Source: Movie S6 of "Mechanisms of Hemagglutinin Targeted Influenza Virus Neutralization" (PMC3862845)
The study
The authors use live-cell imaging, single-particle assays, Western blots and electron microscopy to examine how human antibodies against influenza hemagglutinin (HA) act on the virus. CR6261 is an antibody that binds the HA stem of group 1 influenza A viruses.

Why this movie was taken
It belongs to a cell-free single-particle fusion assay comparing antibody doses; this is the 1500 nM condition, and a companion movie uses 15 nM. A/Puerto Rico/8/1934 (H1N1) particles, incubated with CR6261 carrying Alexa Fluor 488, are bound to sialic acid-decorated proteins in a glass-supported lipid bilayer and filmed by TIRF microscopy. Three panels show the same field: left, merge (overlap white); centre, virus (magenta); right, antibody (green). The virus envelope carries the lipid dye R18 at self-quenching density, so the dye brightens if it is diluted into another membrane. The printed clock runs from -3.2 to 34.4 s, about 0.4 s per frame; t = 0 marks the drop from pH 7.4 to 5.0. Exposure 200 ms. Scale bar probably 2 µm (stated for the companion movie).

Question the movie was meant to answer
What happens to the virus dye and antibody signals of individual particles after the pH drop, and do the particles fuse with the target membrane?

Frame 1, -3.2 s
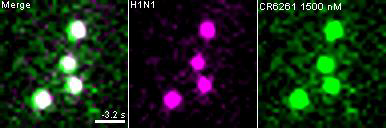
Four influenza particles sit docked on the artificial target membrane at neutral pH, all coated with CR6261. Each virus is studded with hemagglutinin (HA) trimers, whose HA1 heads grip sialic acid and whose stems hold the spring-loaded HA2 fusion machinery. In a cell, endosomal acid loosens the heads, HA2 throws its fusion peptide into the target membrane, and several neighbouring trimers fold back together to merge the two lipid layers. Here a drop to pH 5.0 will stand in for the endosome. From other work, CR6261 clamps the HA stem across HA1 and HA2 and holds it in the prefusion shape, leaving the receptor site on the head free. That fits what the frame shows: every R18-labelled particle carries strong antibody signal, yet stays on the bilayer, presumably through sialic acid.

The R18 is visible but should be largely self-quenched, and each particle's dye remains a compact spot with no spreading halo, so nothing suggests fusion yet. If lipids mix after acidification, a particle should flash and its dye spread outward; if enough trimers are clamped, it should stay compact. The antibody spots look saturated, so they show that CR6261 is bound, but not what fraction of HA is occupied.

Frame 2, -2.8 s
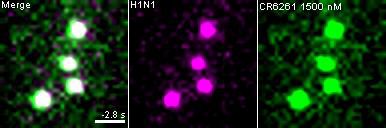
The four virions did not visibly change over these 0.4 s, as expected while the pH is still 7.4 and HA remains in its metastable prefusion form. Each particle keeps its place, although the bilayer beneath it is fluid. A single HA head binds sialic acid only weakly, so a virion that neither drifts nor leaves is probably held by many heads at once, which CR6261 on the stems would leave free to bind.

R18 stays in compact spots without a flash or halo, so the viral and target lipids remain separate, and CR6261 stays on every particle. The slightly altered outlines of the antibody spots are noise, since virions of roughly 100 nm are too small for their shape to be resolved here. This stretch therefore serves as the baseline: without acid, even an unclamped HA should stay unfired, so the lack of fusion says nothing yet about inhibition by the antibody.

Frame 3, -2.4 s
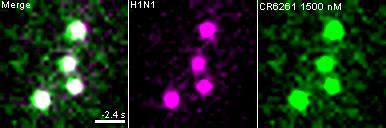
The four virions remain docked, antibody-coated and unfused at pH 7.4. Each keeps its position and its compact R18 spot, with no flash or outward spread, so its envelope is still separate from the target bilayer. The CR6261 signal also persists on every particle. That fits an antibody that, in other work, lets go of HA far more slowly than the sub-second gap between these frames, although the saturated display could hide a modest loss or gain.

The middle particle's antibody spot looks rounder than before, but its dye spot does not move with it, so this is flicker rather than antibody redistributing over the virion. The faint antibody-channel haze between particles is probably not mainly unbound CR6261, because the 15 nM companion begins with a similar haze despite a hundredfold lower dose, if the two are displayed alike. In related single-virion assays the target bilayer carries fluorescein as a pH sensor, seen in the same channel (PMC8877538, PMC3150058). If that is so here, the steady haze reports that the medium is still neutral.

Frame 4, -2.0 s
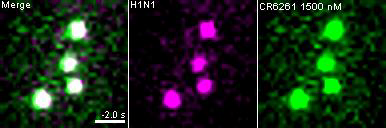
The four virions still sit docked, CR6261-coated and unfused at pH 7.4, with no visible change beyond flicker. Each R18 spot stays compact and in place, including the middle particle's, which looks slightly smaller but shows neither a flash nor dye spreading into the bilayer around it.

This steadiness also helps with a known weakness of the dye. R18 is inserted into the envelope rather than covalently fixed there, and in other work it can slowly hop between closely apposed membranes without fusion. No such leak shows here over about a second, so a sudden flash with a spreading halo after acidification would point to lipid mixing, probably driven by HA2.

The faint antibody-channel extensions beside the top and middle particles have no partner in the virus dye and are no larger than the surrounding speckle, so they do not show CR6261 being shed or newly recruited.

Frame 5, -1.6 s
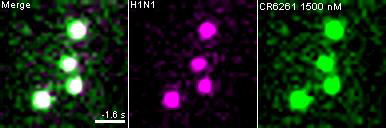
The four virions remain docked, CR6261-coated and unfused, but the medium around them may just be starting to change. The haze between particles in the antibody channel is slightly dimmer than before, which would fit the first acid reaching a pH-sensitive dye on the bilayer; one frame could still be noise. The R18 spots stay compact and in place, so the viral and target lipids are still separate. The faint antibody extensions beside the top and middle particles have changed or gone, which supports reading them as noise. A similar one now beside the lowest particle has no partner in the virus dye and deserves the same caution.

The steady docking also says something about neuraminidase, the envelope's other major spike, which cuts sialic acid. In other work, its cutting combined with HA rebinding lets influenza virions creep across or leave a receptor-coated surface (PMC5366856). None visibly does so over these 1.6 s, so HA attachment probably outweighs receptor cutting on this short timescale, though steps smaller than the optical blur would go unseen.

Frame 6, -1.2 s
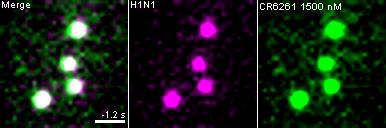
The four virions remain docked, CR6261-coated and unfused while the medium around them is visibly changing. The antibody-channel haze over the bilayer has fallen to about half its starting level, with a clear step since -1.6 s. This is probably acid arriving and dimming a pH-sensitive dye on the bilayer, as in related assays (PMC8877538), though buffer flow carrying away unbound fluorophore would look alike. Local pH may therefore already lie between 7.4 and 5.0, ahead of the marked zero.

Each R18 spot stays compact and in place, so the viral and target lipids are still separate. The antibody extension beside the lowest particle has vanished with no matching change in its dye, which supports reading it as noise rather than CR6261 leaving the virus.

The remaining haze between the middle particle and its nearest neighbour is unlikely to be an antibody bridge: an IgG spans only about 15 nm, while these virions sit about 1.7 µm apart if the scale bar is 2 µm. The four neither cluster nor move together, so each should give an independent test of fusion.

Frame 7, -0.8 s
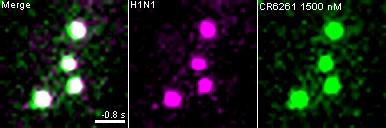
The four virions stay docked, CR6261-coated and unfused as the medium change nears completion. The antibody-channel haze over the bilayer has dropped to about a quarter of its starting level, fading by a similar amount near the virions and far from them. Such an even loss fits a pH-sensitive dye on the bilayer meeting acid, or washout of unbound fluorophore, rather than CR6261 shed by particular virions. The slightly smaller antibody spots probably reflect the loss of this haze beneath them.

In related assays the incoming buffer drags loosely held influenza virions along the bilayer (PMC3578201). None moves here, so these four are firmly anchored before HA should have had time to fire.

The R18 spots stay compact. A faint speck of virus dye lies just outside the lowest particle, but is probably noise: dye escaping into a fluid bilayer would not stay in a spot, since lipids there typically diffuse at about 1 µm² per second and should spread over roughly a micrometre within one frame interval. The antibody bulge on that side does not overlie the speck, so no fragment of coated envelope is breaking away.

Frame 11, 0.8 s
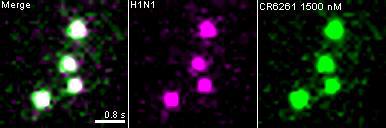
The drop to pH 5.0 is now essentially complete, yet 0.8 s after the marked zero all four virions remain docked, CR6261-coated and unfused. The antibody-channel haze over the bilayer was down to about a tenth of its starting level at 0.0 s and has nearly reached its floor. Related assays set zero the same way, when almost all of a bilayer-bound fluorescein signal has gone (PMC8877538), so the dimming probably marks the acid's arrival. Each R18 spot stays compact, with no flash or spreading halo. The dye speck beside the lowest particle vanished within a frame, so it was noise; the faint patch now below that particle deserves the same caution.

Protons should now be destabilising HA: unclamped heads would loosen and HA2 could fire. CR6261 may be holding its trimers shut, but this is far too early to credit it, since antibody-free virions of this strain took about 46 s on average to hemifuse in a comparable assay (PMC4755761).

CR6261 shows no abrupt release from any virion. Alexa Fluor 488 is largely insensitive to this pH change, so the persistent spots mean bound antibody, though the saturated display could hide partial loss.

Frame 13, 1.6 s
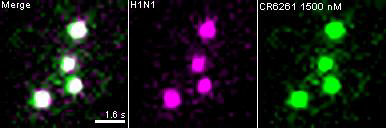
The four virions are still docked, CR6261-coated and unfused 1.6 s into the acid. Each R18 spot stays compact, with no flash or spreading halo, so the viral lipids have not visibly mixed with the target bilayer. The faint dye patch below the lowest particle has gone, leaving no sign of lipid leaking there.

The middle particle's antibody spot has shrunk while its nearest neighbour's has grown, but both changes are within the flicker seen before acidification. CR6261 passing from one virion to the other is unlikely, because antibody shed into solution would be diluted rather than collected by one neighbour.

Other acid responses could be under way unseen. In other work, the M2 channel lets protons into the virion, loosening the M1 matrix layer beneath the envelope. CR6261 binds HA and should not block M2 directly, but neither label reports on the interior. The short wait still cannot separate clamped HA from a normal lag.

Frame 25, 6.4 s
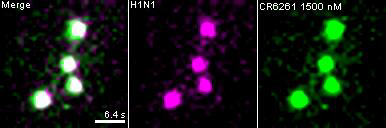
The four virions have now spent 6.4 s in acid without visibly fusing. Their R18 spots fluctuate in size but stay compact and in place, and no flash or spreading halo appears at any point, so lipid mixing has not been detected. The wait is still short beside the roughly 46 s mean hemifusion delay reported for this strain without antibody (PMC4755761), so the silence does not yet point to inhibition.

CR6261 remains on every virion, but that is weaker evidence about HA shape than it seems. In other work, its epitope combines HA1 with the HA2 helix beside the fusion peptide, an arrangement that acid refolding disrupts, so wholesale refolding might release much of the antibody. Yet in the 15 nM companion one particle keeps its antibody spot after its R18 has flashed and spread. A coated virion can therefore still fuse, presumably through trimers without antibody, and retention here does not show that every stem is clamped.

The earlier antibody size difference between the middle virion and its nearest neighbour rises and falls without a trend, supporting flicker. The small antibody speck beside the lowest particle has no clear dye partner, so it is not evidence of shedding.

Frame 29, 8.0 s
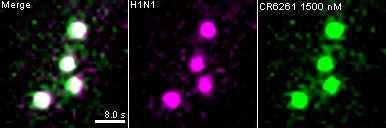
Eight seconds into acid, the four virions remain docked, CR6261-coated and without visible fusion. The R18 fringe around the middle particle's nearest neighbour is slightly wider now, but it is no larger than earlier flicker and does not spread outward, so it is not lipid mixing. Because the spots are displayed near saturation, a small brightening could be missed.

CR6261 need not cover every HA to block fusion. In other work on this strain, about 74 bound Fab fragments halved hemifusion and about 248 abolished it, well short of the sites available on several hundred trimers; modelling of those data favours four to six active neighbours acting together within the contact patch (PMC4755761). Scattered clamped trimers can therefore break up those clusters, and at 1500 nM clamping is probably dense. Docking alone cannot confirm it, since acid-loosened heads stay tethered to HA2 by a disulfide and may still hold sialic acid.

The antibody speck seen near the lowest particle has not persisted, and no virion has lost its coat, so it does not show shedding.

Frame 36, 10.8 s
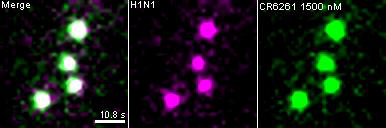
The four virions stay docked, CR6261-coated and without visible fusion through 10.8 s of acid. The middle particle's R18 spot looks smaller now, but it shrinks and recovers repeatedly over this interval and never flashes first, as dequenching dye should before draining into the bilayer. The faint dye haze beside the lowest particle appears only in this last frame, around a core that does not brighten, so it is not yet evidence of lipid mixing. A thin antibody arc between the middle virion and its nearest neighbour lasted one frame, again without either particle moving.

Silence has another possible cause besides clamping. In other work, HA can fuse only after a protease cuts its precursor HA0 into HA1 and HA2, so poorly cleaved virions would also stay quiet in acid. Neither label reports cleavage. Acid itself probably did arrive, since the antibody-channel haze collapsed around the marked zero. In the 15 nM companion some particles do flash and spread their dye, the first at 18.4 s, so virus in that run was fusion-competent; whether these four are remains untested.

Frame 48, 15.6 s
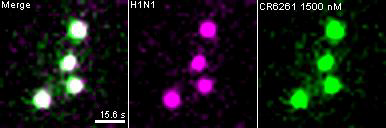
The four virions remain docked, CR6261-coated and without visible fusion after 15.6 s of acid. The dye haze beside the lowest particle had gone by 11.6 s without a flash, so it was not the start of lipid mixing. Later dye wisps around it also vanish, and its R18 ends as a compact spot.

This suggests which step has not been reached. R18 reports free mixing of the outer lipid leaflets (hemifusion), which precedes the fusion pore, so these virions have not got that far. That fits CR6261 acting on HA's first refolding steps. It would not exclude restricted hemifusion, described in other work, in which leaflets touch or merge but lipids barely flow, and the saturated display could hide weak mixing.

Because the particles should act independently, four joint silences mean more than one, but this wait is well inside the reported antibody-free lag for this strain, and in that work only about 45% of its virions fused at all (PMC4755761).

An antibody strand briefly joins the middle virion to its nearest neighbour again, then disappears with neither moving, so flicker or blur remains likelier than cross-linking.

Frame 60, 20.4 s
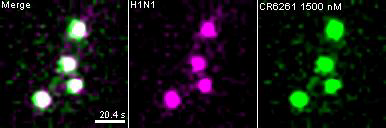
The four virions remain docked, CR6261-coated and without visible fusion after 20.4 s of acid. A dye tail below the lowest particle at 18.0 s is gone by the next frame, without a flash. The top particle's faint dye haze is new and lies beside a core that shows no flash, so neither shows lipid mixing.

The longer silence may also be hardening. In other work, HA that refolds in acid without enough active neighbours is spent, its fusion peptide often ending in the viral membrane instead of the target (PMC4755761). Any unclamped minority could therefore be firing uselessly, leaving fewer trimers to assemble a fusion cluster. That loss would be invisible here; the persistent antibody shows CR6261 still on the virus but not the shape of the HA it holds or of the trimers without it.

Antibody fringes the virions on the same side, by the same roughly 0.15 µm on all four throughout the recording so far, which means the two channels are slightly misaligned rather than CR6261 gathering at one pole. The faint antibody patch between the lower particles lacks a clear dye partner, so it does not establish shedding.

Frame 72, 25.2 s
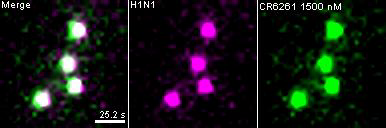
The four virions remain docked, CR6261-coated and without visible fusion after 25.2 s of acid. The dye haze beside the top particle was gone by 21.2 s without a flash, so it was not lipid mixing. All four R18 spots end compact. A simple lag still explains them: antibody-free virions of this strain took about 46 s on average to hemifuse in a comparable assay (PMC4755761), and of six particles in the 15 nM companion only one had flashed by this time.

The bilayer between the virions stays dark in the dye channel, and slightly darker than before acid. That is the firmer sign that little R18 has escaped, because this background is not saturated, whereas in the 15 nM companion it rises clearly once particles fuse.

The surroundings are dark in the antibody channel too, having dimmed around the acid step. That probably reflects a bilayer pH dye quenched by acid, so it says little about how much CR6261 remains in solution or whether retention depends on rebinding. The faint antibody haze among the three lower particles keeps changing shape without building up, so it is probably blur or noise rather than shed antibody.

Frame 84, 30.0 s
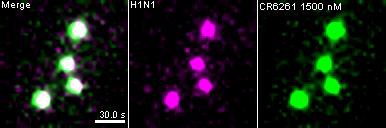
The four virions remain docked, CR6261-coated and without visible fusion after 30 s of acid. The middle virion and its nearest neighbour end with smaller R18 spots than at 25.2 s, but neither flashes first and the middle one's spot shrinks and recovers on the way, so this is flicker rather than dye draining into the bilayer. A dye wisp between these two at 27.6 s is gone by 28.4 s, and the top particle's haze, again beside a core that does not flash, is no better evidence of mixing.

CR6261 persists on all four, while small antibody patches near the middle and lower particles vanish without any virion losing its coat.

For infection, a lasting stall could be decisive. In other work, stem antibodies can ride into endosomes on the virus, and a virion that cannot fuse there is carried on toward lysosomes and degraded. This membrane offers no such deadline, and 30 s is still shorter than the mean antibody-free lag reported for this strain (PMC4755761), so the movie so far shows silence rather than a proven delay or permanent inactivation.

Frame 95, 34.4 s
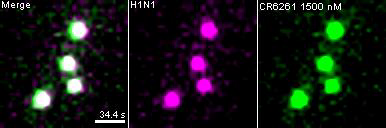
The four virions end the recording docked, CR6261-coated and without visible fusion after 34.4 s of acid. The middle virion's R18 spot, small at 30.0 s, has recovered, confirming flicker. Dye that had flowed freely into the bilayer should have drained from the virus within seconds, as it does in the 15 nM companion, so the four lasting compact spots argue against full lipid mixing. The bilayer agrees: its dye background has fallen slightly since before acid, whereas in the companion it more than doubles over the same time. The lasting spots also show that R18 has not simply bleached away. Restricted hemifusion, with little lipid flow, would still be missed.

CR6261 stays on every virion, while faint antibody links between the middle pair come and go. Dense stem clamping that leaves too few free neighbouring trimers is a plausible reading, but these frames do not require it. In the companion two of six particles had fused by this time, at 18.4 and about 31 s, and antibody-free virions of this strain took about 46 s on average, with only 45% fusing (PMC4755761). Four silent particles could therefore occur by chance; many more, and a longer wait, are needed.

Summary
Influenza hemagglutinin (HA) holds a virion to sialic acid through its heads and, in acid, refolds to drive viral and target membranes together. In other work, CR6261 clamps the HA stem in its prefusion shape while leaving the receptor site free.

From -3.2 s, four virions sat docked at neutral pH, each with a compact R18 spot and strong CR6261 signal. From about -1.6 to 0 s the antibody-channel haze over the bilayer collapsed to about a tenth, probably because acid dimmed a pH-sensitive dye there. The same four then stayed docked and antibody-coated to 34.4 s. None flashed, drained its dye or left the bilayer. Spot sizes flickered, and brief dye or antibody wisps vanished without a lasting change in any virion.

Clamped HA may have left too few free neighbours to act together. That mechanism is inferred: the movie shows persistent antibody and absent lipid mixing, not HA shape. Restricted hemifusion, weak mixing, virions unable to fuse or an ordinary lag could also look silent.

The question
After the pH drop, all four particles keep a compact R18 spot and their CR6261 signal, and none visibly fuses with the target membrane within 34.4 s. The baseline at -3.2 s, compared with 1.6, 15.6 and 34.4 s, shows this. The unsaturated dye background of the bilayer supports it, falling slightly here while it more than doubles over the same time at 15 nM. The movie therefore answers clearly that free lipid mixing was not seen. It answers only partly whether fusion was blocked. In the 15 nM companion two of six particles fuse by 34.4 s (at 18.4 and about 31 s) and another at about 53 s. Antibody-free virions of this strain had a mean lag of about 46 s and a 45% yield in a comparable assay (PMC4755761). Four silent particles in 34.4 s fit a dose-dependent block but could occur by chance; counts over many particles and a longer wait are needed.

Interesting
1. The antibody-channel haze starts at a similar level at 15 and 1500 nM and collapses around the marked zero in both. Fluorescein on the bilayer, used in related assays to time acid arrival (PMC8877538, PMC3150058), explains this better than unbound CR6261. I am fairly sure of the dimming, moderately sure of the cause. Test: exchange buffer at pH 7.4, and acidify a bilayer without antibody.

2. In the 15 nM companion, one particle keeps its antibody spot after its R18 has spread. Bound CR6261 alone thus does not prevent fusion; enough trimers must be occupied. In other work about 74 Fabs per virion halved this strain's fusion and about 248 abolished it (PMC4755761). Good confidence in the observation, from one particle. Test: count antibodies on fusing and silent virions with an unsaturated display.

3. No virion creeps or detaches as the acid flows in or afterwards; positions scatter by only about 20 to 40 nm. In related work many influenza virions roll under buffer flow until HA engages the bilayer (PMC3578201), so these were anchored beforehand, perhaps by many HA heads outweighing neuraminidase. Immobility is clear; cause is speculative. Test: neuraminidase inhibitor or added soluble sialidase, with longer tracking.

